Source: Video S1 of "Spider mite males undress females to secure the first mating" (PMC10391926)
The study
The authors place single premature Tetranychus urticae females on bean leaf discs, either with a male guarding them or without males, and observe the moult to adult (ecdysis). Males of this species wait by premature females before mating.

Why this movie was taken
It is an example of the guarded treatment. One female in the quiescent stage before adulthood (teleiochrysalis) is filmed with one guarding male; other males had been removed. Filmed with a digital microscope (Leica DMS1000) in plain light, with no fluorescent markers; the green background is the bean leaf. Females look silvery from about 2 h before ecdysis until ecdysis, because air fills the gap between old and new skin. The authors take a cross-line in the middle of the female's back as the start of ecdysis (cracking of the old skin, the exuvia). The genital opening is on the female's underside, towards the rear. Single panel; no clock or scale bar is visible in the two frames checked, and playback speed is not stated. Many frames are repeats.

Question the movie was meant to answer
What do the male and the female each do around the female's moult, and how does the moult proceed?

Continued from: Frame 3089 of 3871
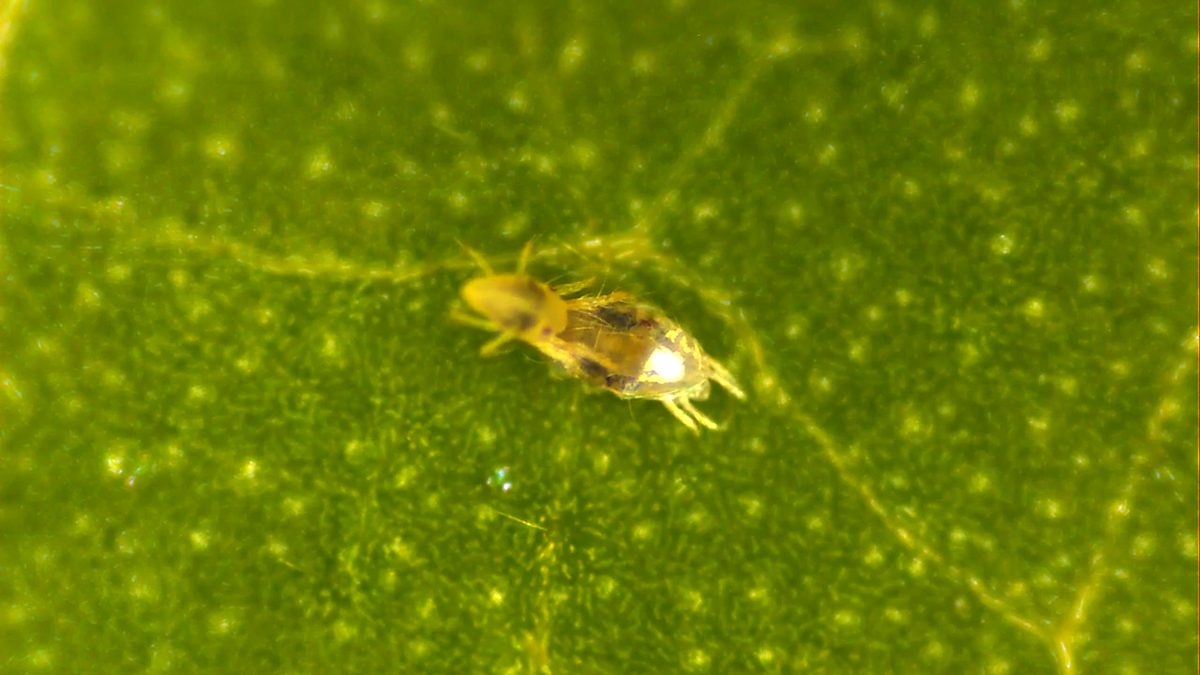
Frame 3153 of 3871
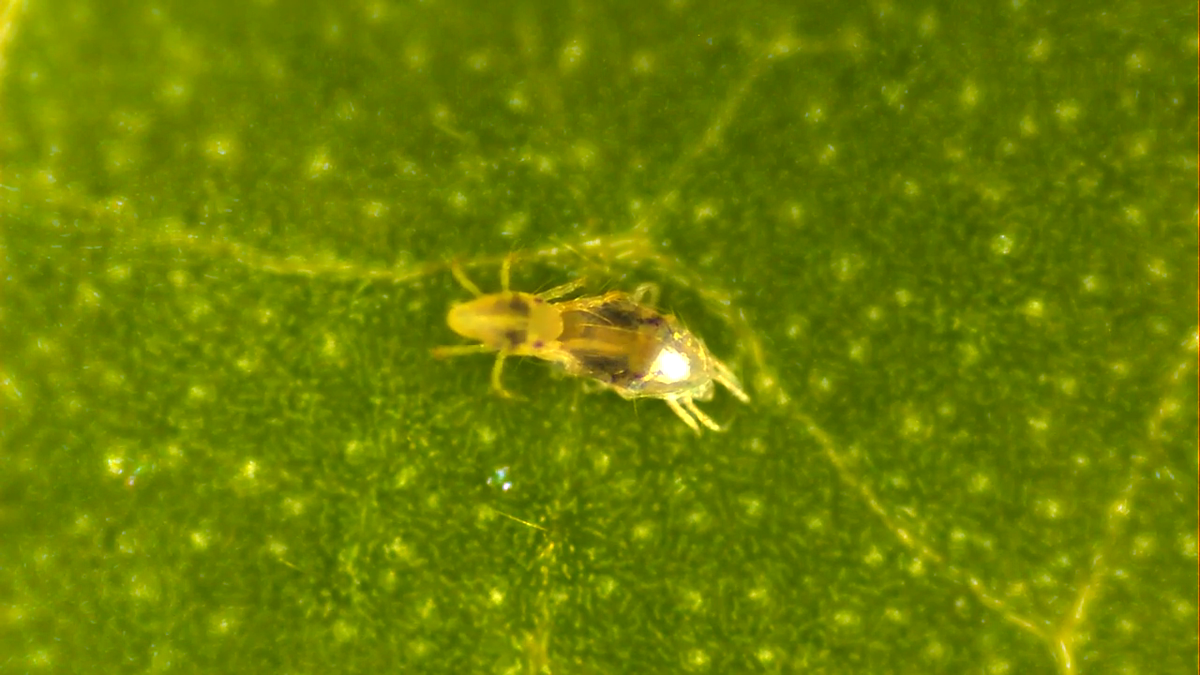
The female's hind body is probably coming free of the rear exuvia. A pale, bent loop appears at her side nearest the vein partway through, just behind the silvery front skin, and stands out clearly by the end. It is best read as one of her hind legs drawn out of its old sheath and flexing, although a curl of shed skin could look similar. If it is a leg, she is now contributing her own movement.

The male keeps his head at her rear end. He first re-places his hind legs, then swings his body into line with hers and edges further back, exposing a little more dull, air-free back. A straight pull along her axis would suit stripping the rear skin off like a sleeve, and the amber strips running along her back are probably his forelegs bracing there. His mouthparts and any skin they hold remain unresolved.

Her front skin and leg sheaths stay on and shift only slightly, so the rear half is being freed first. He is still not beneath her, so mating has not begun.

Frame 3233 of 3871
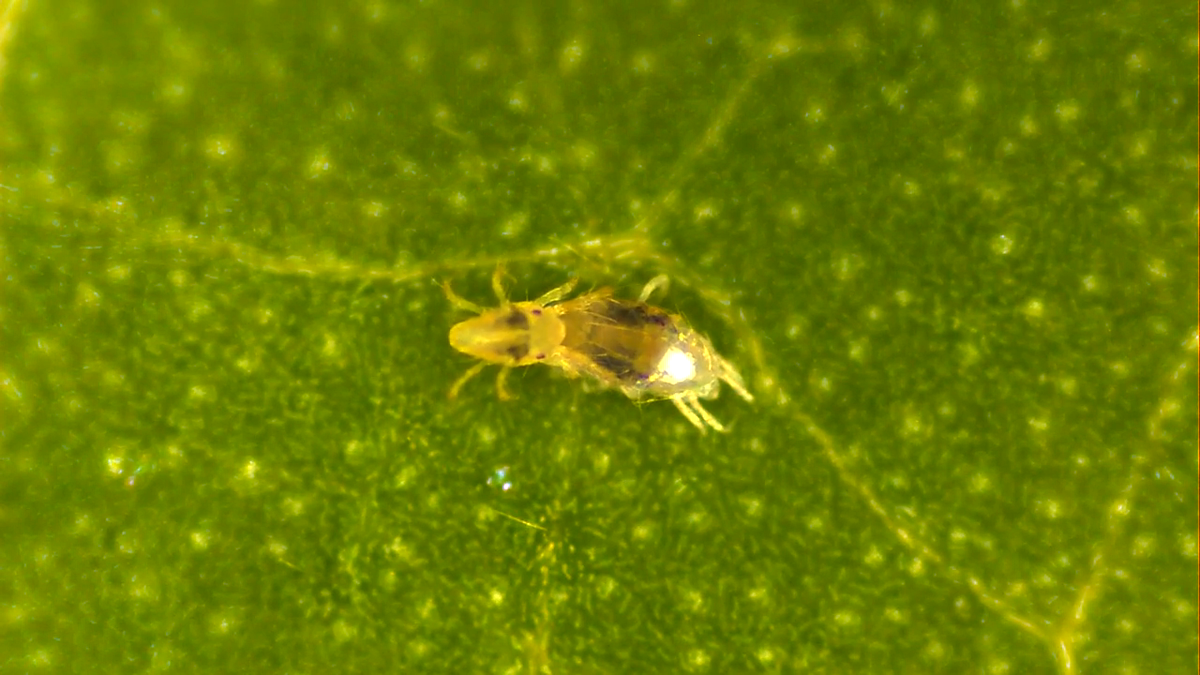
The female is now probably working a hind leg on her own, which strengthens the reading that her rear half is largely out of the old skin. The pale loop on her vein side folds in against her body, reaches outward toward the vein, then bends again at its tip. Shed skin could curl, but this repeated flexing and reaching is much better explained by a muscle-driven leg searching for a foothold. Purchase on the leaf would let her brace and draw her front body out of the remaining skin.

The male's steady retreat has paused. He keeps his head at her rear end and resets a hind leg, while the amber strips along her back change position, probably as his forelegs shift. He may be holding the rear skin or waiting at the end where mating will occur; his mouthparts still cannot be resolved.

Her front half remains silvery, with its leg sheaths splayed and only slightly rocking, so ecdysis is incomplete. The male is not beneath her, and copulation has not begun.

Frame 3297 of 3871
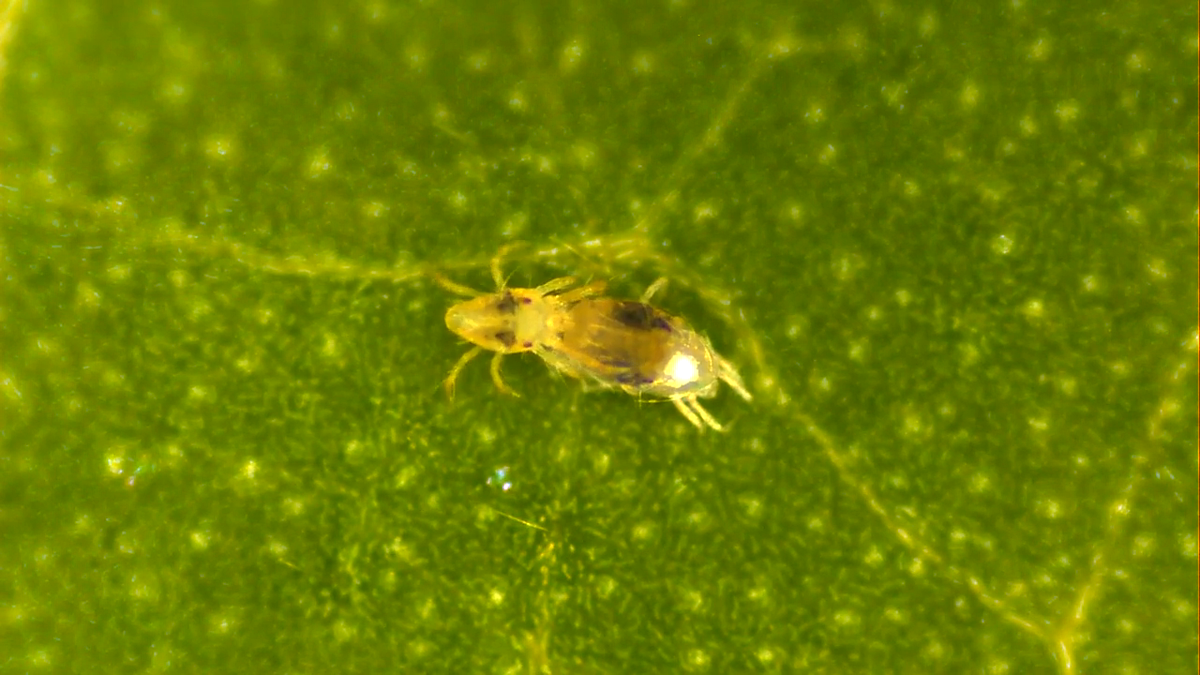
The rear half of the moult moves on in a hold followed by a step. For most of the interval the male keeps his head at the female's rear end, making only slight adjustments. At the end he re-places his hind legs, one of them reaching to the vein, swings his tapering rear toward that side and backs up a little. More of her dull, air-free back is exposed as he does so. This fits bracing against the leaf for another pull on the rear exuvia, so his earlier pause was probably not the end of his involvement. The pale material at his front could be bunched old skin or his own body, so the pull itself remains unproven.

The female's dark gut patches change shape with his step, one broadening and the other narrowing, probably because her soft body rolls or stretches. Her free hind leg stays extended with only small movements. Her front half is still silvery and sheathed, so ecdysis is incomplete, and he is not beneath her to mate.

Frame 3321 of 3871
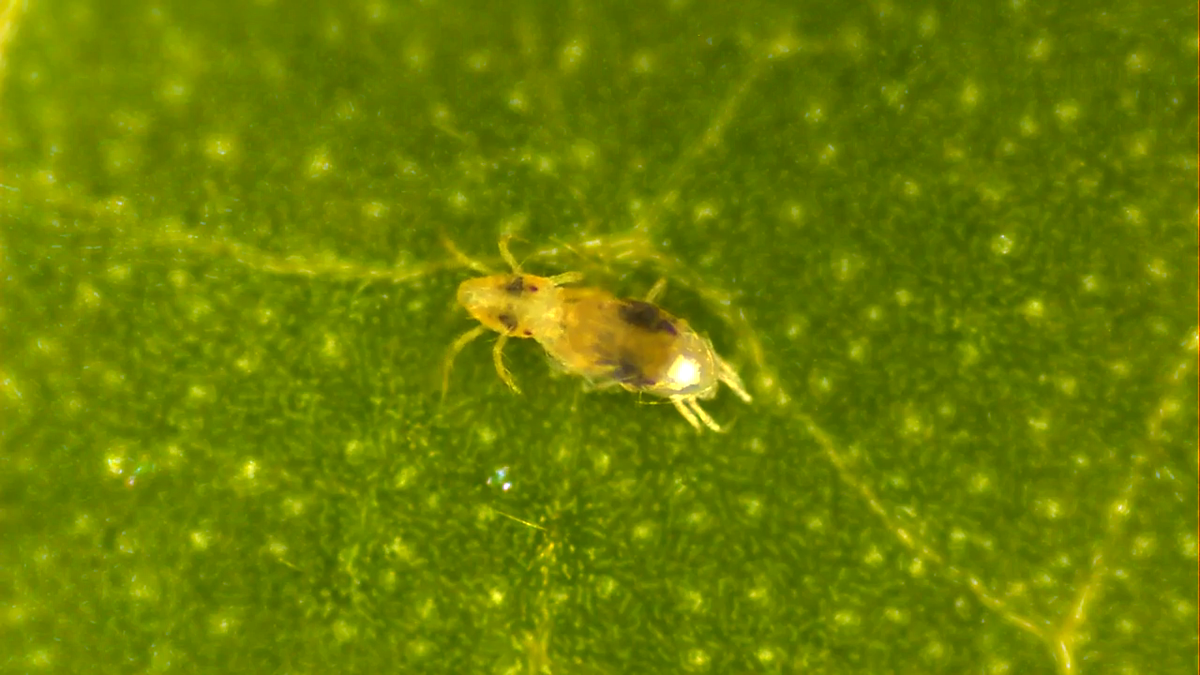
The male stops backing away and edges forward again, closing up on the female's rear. This is his first clear reversal since he began drawing back from the split. He swings his tapering rear back toward her axis and stretches a hind leg out behind, while his head stays at her rear end. The pull-like phase may be giving way to a new grip or a move toward mating, although he could also be resetting for another pull.

The female's rear back bulges and softens in outline, while her front skin stays sharp. The amber strips across it fade and blur, and her dark gut patches change shape. She is probably raising her freed hind body out of the focal plane, or the male is lifting it; movement of his forelegs could explain the lost strips alone. A raised rear would make her underside easier to reach, but he is not visibly beneath her, so copulation has not begun.

Her front half remains silvery and sheathed, and her free hind leg stays extended, so ecdysis is still incomplete.

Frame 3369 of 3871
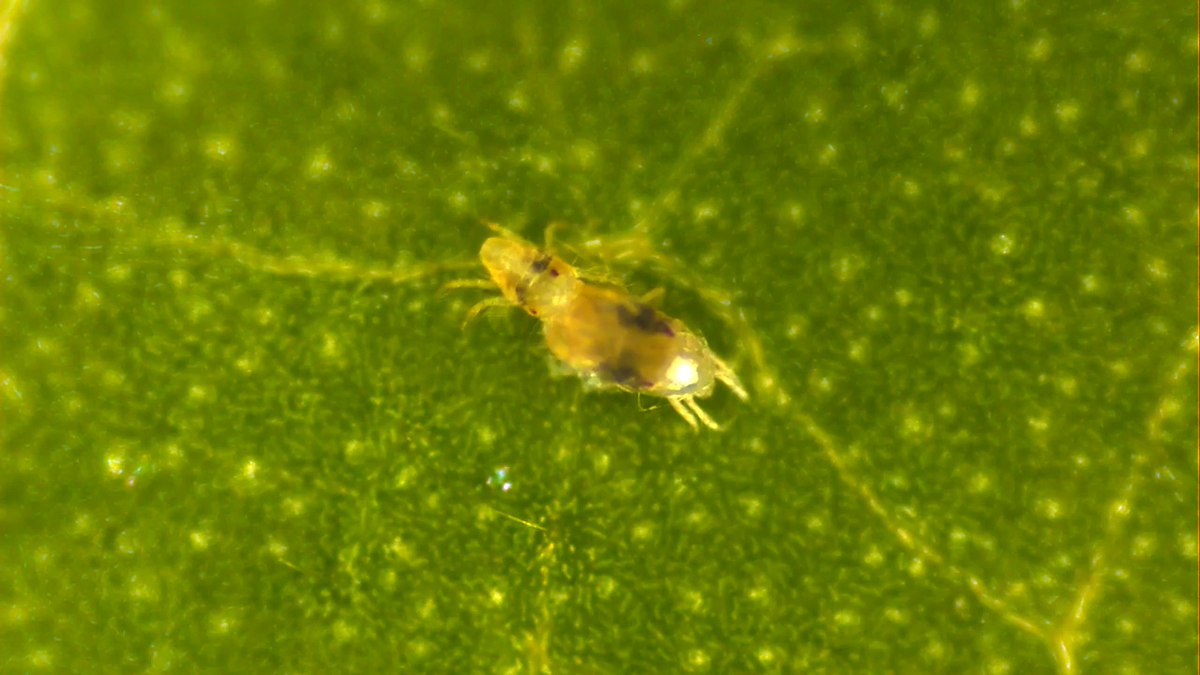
The male swings round the female's rear and closes in, rather than resuming his backward pull. His tapering rear moves toward the vein, fastest partway through, and then he mostly holds still while re-placing legs. His head stays at her rear end and a vein-side foreleg reaches along her flank. He may be changing the angle of his hold on the old skin, or lining up for mating, but he is not beneath her.

The female's freed hind body looks shorter and rounder, and her vein-side hind leg goes from reaching outward to folded closer in. Her soft rear is probably contracting or tilting, as the last note suggested, though his push could also compress it. Pale, ragged material becomes more evident along her rear flank away from the vein, and is best read as crumpled rear exuvia. That supports its removal from her rear, but not who is moving it.

Her silvery front skin and leg sheaths barely move, so ecdysis is still incomplete.

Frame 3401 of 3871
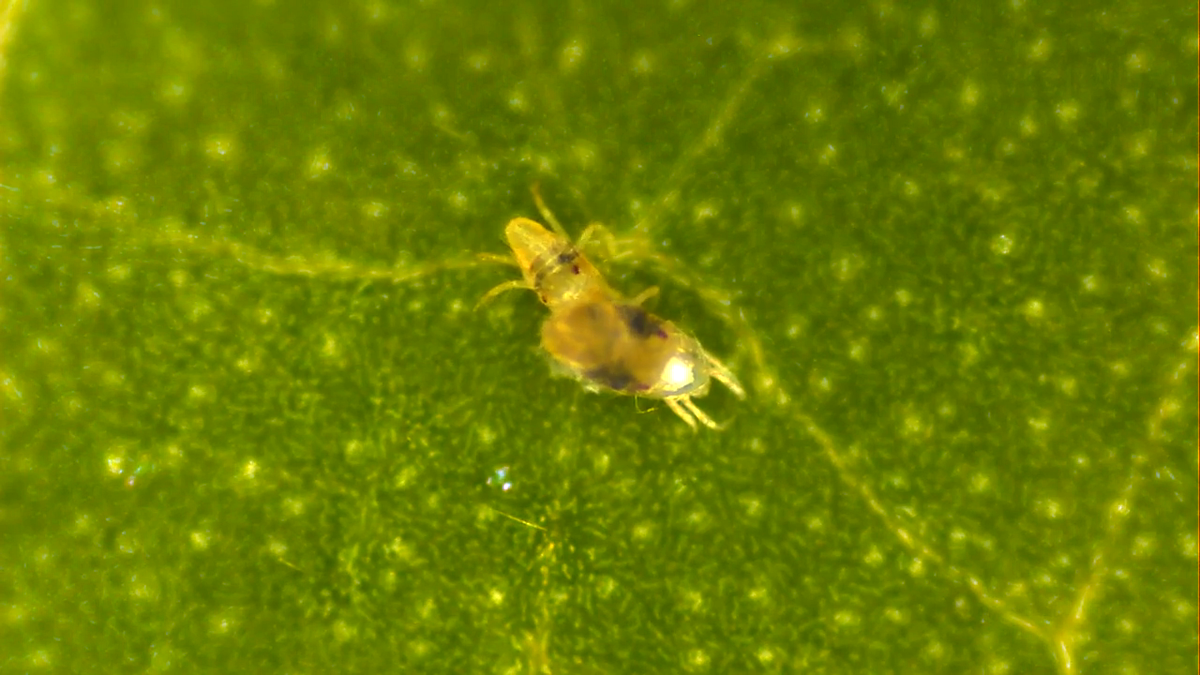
The female's freed hind body is probably tilting upward, and the male keeps closing in on it, so the pair looks closer to a mating position. Her rear swells into a rounder, blurred dome with a notch in front of it, while her silvery front stays sharp, as expected if the soft hind end bends up out of the focal plane. She could be lifting it herself, or he could be pushing it up from behind. In this species the male typically mates from beneath the raised female rear, but he is still mostly behind her, with his eyes and back exposed, so copulation cannot be called.

He swings his tapering rear further toward the vein, re-places his legs and ends with one bent against it, probably for footing. This continued approach favours a shift away from pulling skin.

Her vein-side hind leg extends again from its folded position, but her front skin and leg sheaths remain on, so he is lining up before ecdysis is complete.

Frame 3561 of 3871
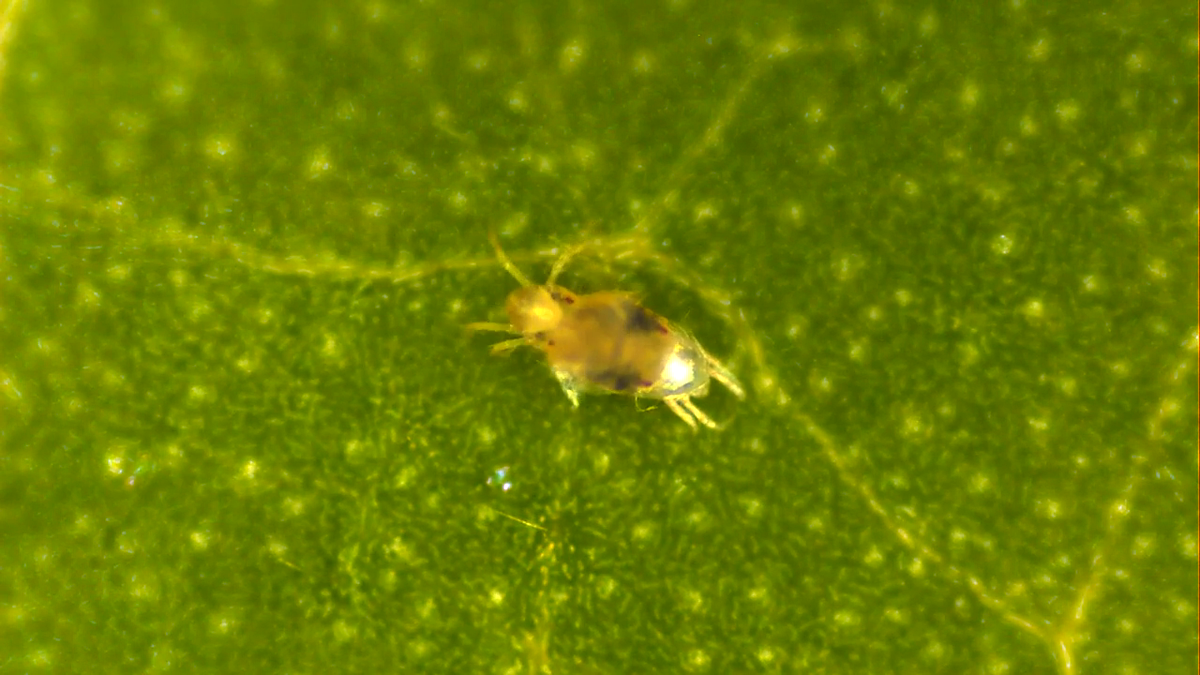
The male has probably begun copulating while the female is still half in her old skin. He first foreshortens his tapering rear, then curls it up and forward over his own back until it is a bright, rounded bulb against her hind end. By the end he lies in line with her and further under, leaving mainly the bulb, his eyes at its edges and his splayed legs exposed. This last change comes in one jump after a short freeze in the footage, so part of his approach is probably missing. In spider mites the male mates from below, arching his rear upward to bring the aedeagus to her genital opening; the contact itself is hidden here.

The female's rear stays blurred and domed over him, consistent with being raised, while her front remains silvery, with its leg sheaths barely moving. Freeing her rear first would thus give him access before she can walk away. Crumpled rear skin projects further from her flank as he settles, probably pushed aside by him. That it is loose at her rear while the front skin is still on fits his having stripped it, though his mouthparts were never seen pulling.

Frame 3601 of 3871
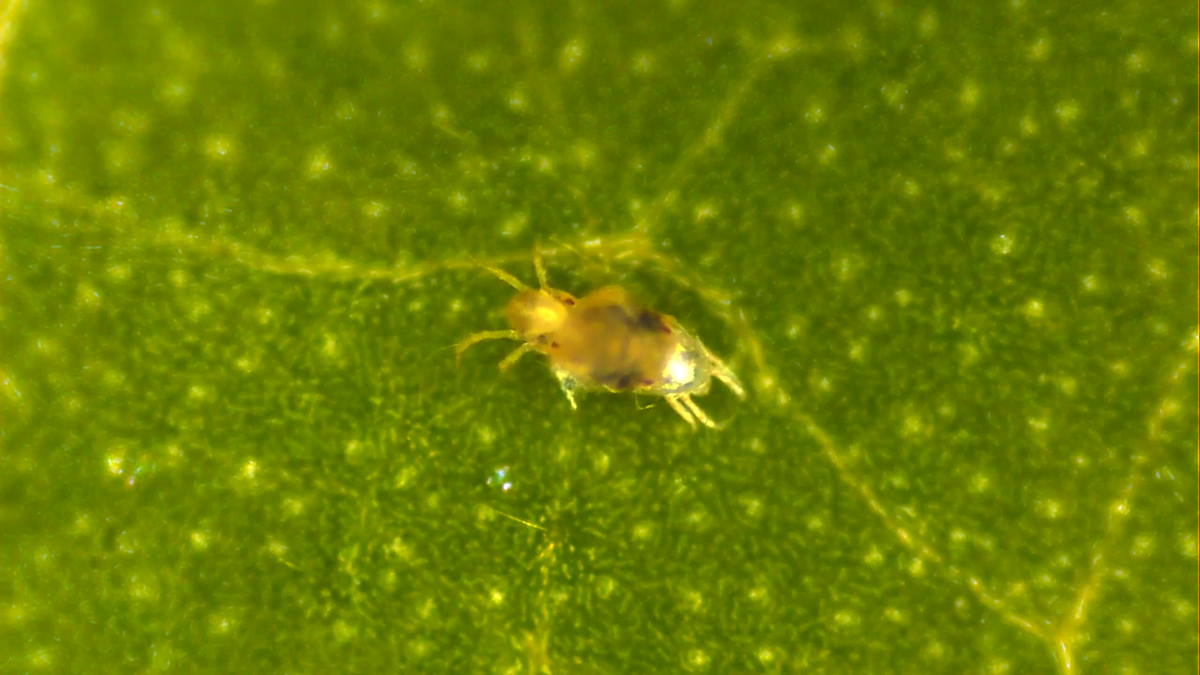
The pair holds the mating posture, which strengthens the reading that the male is copulating with a female still half in her old skin. His upturned rear stays pressed against her hind end as a bright bulb, with his eyes at its base, instead of uncurling as it would if this were a passing turn. His legs do the visible work. On the side away from the vein one sweeps out and hooks at its tip while its neighbour repeatedly re-bends, and the vein-side legs swing to new angles. He is probably bracing on the leaf to keep his rear aligned beneath her; the genital contact itself stays hidden.

The female's freed hind body bulges toward the vein into a rounder, blurred lobe, and her gut patches shift with it. Her soft body is probably being tilted or pushed up by him, though she could be contracting it herself. Her front stays silvery and its leg sheaths still, so ecdysis appears stalled while the pair stays joined.

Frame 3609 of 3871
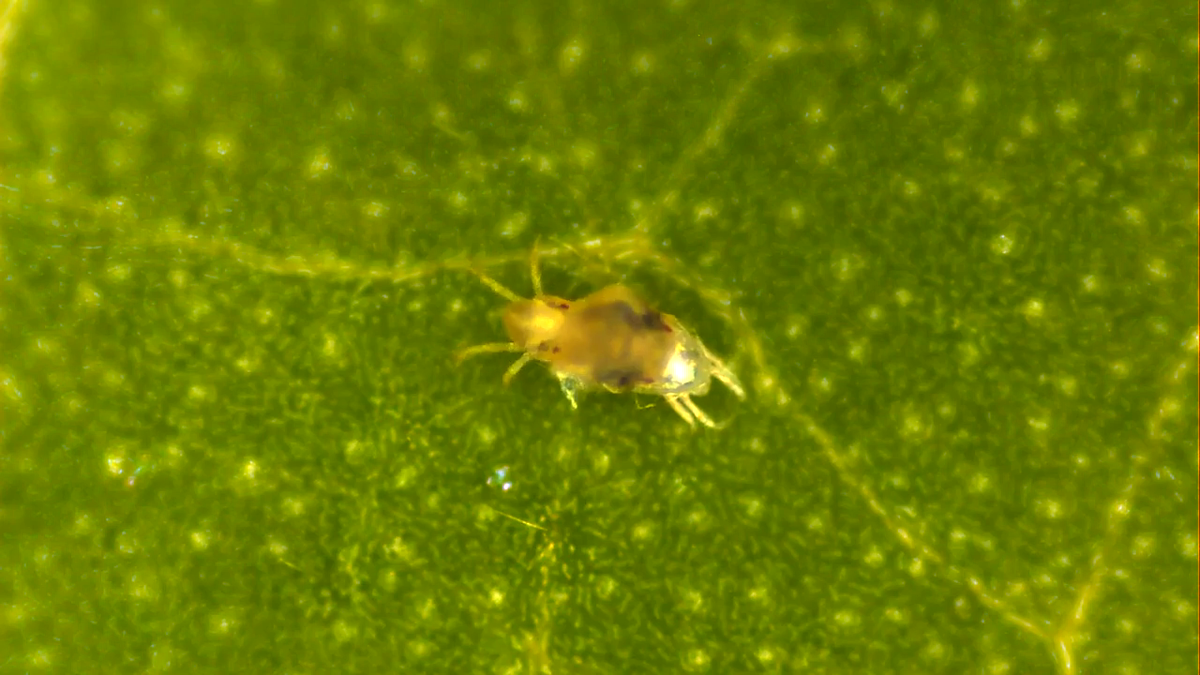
The pair stays joined in the probable mating posture, with only small adjustments. The male keeps his upturned rear against the female's hind end. The bulb settles slightly lower and its bright spot spreads, as if he is changing the angle of his arched rear, while his splayed legs keep nearly the same footholds. Holding on after the leg re-bracing of the last interval fits a male who has found a stable position, although genital contact and any sperm transfer remain hidden beneath her.

The female's soft hind body shifts slightly with him: the bulge on her vein side peaks a little further forward, and the gut patch beside it changes outline. His adjustment is probably rocking her, though a small contraction of her own would look similar. Her silvery front skin and leg sheaths do not move, so she makes no visible progress in shedding the front half.

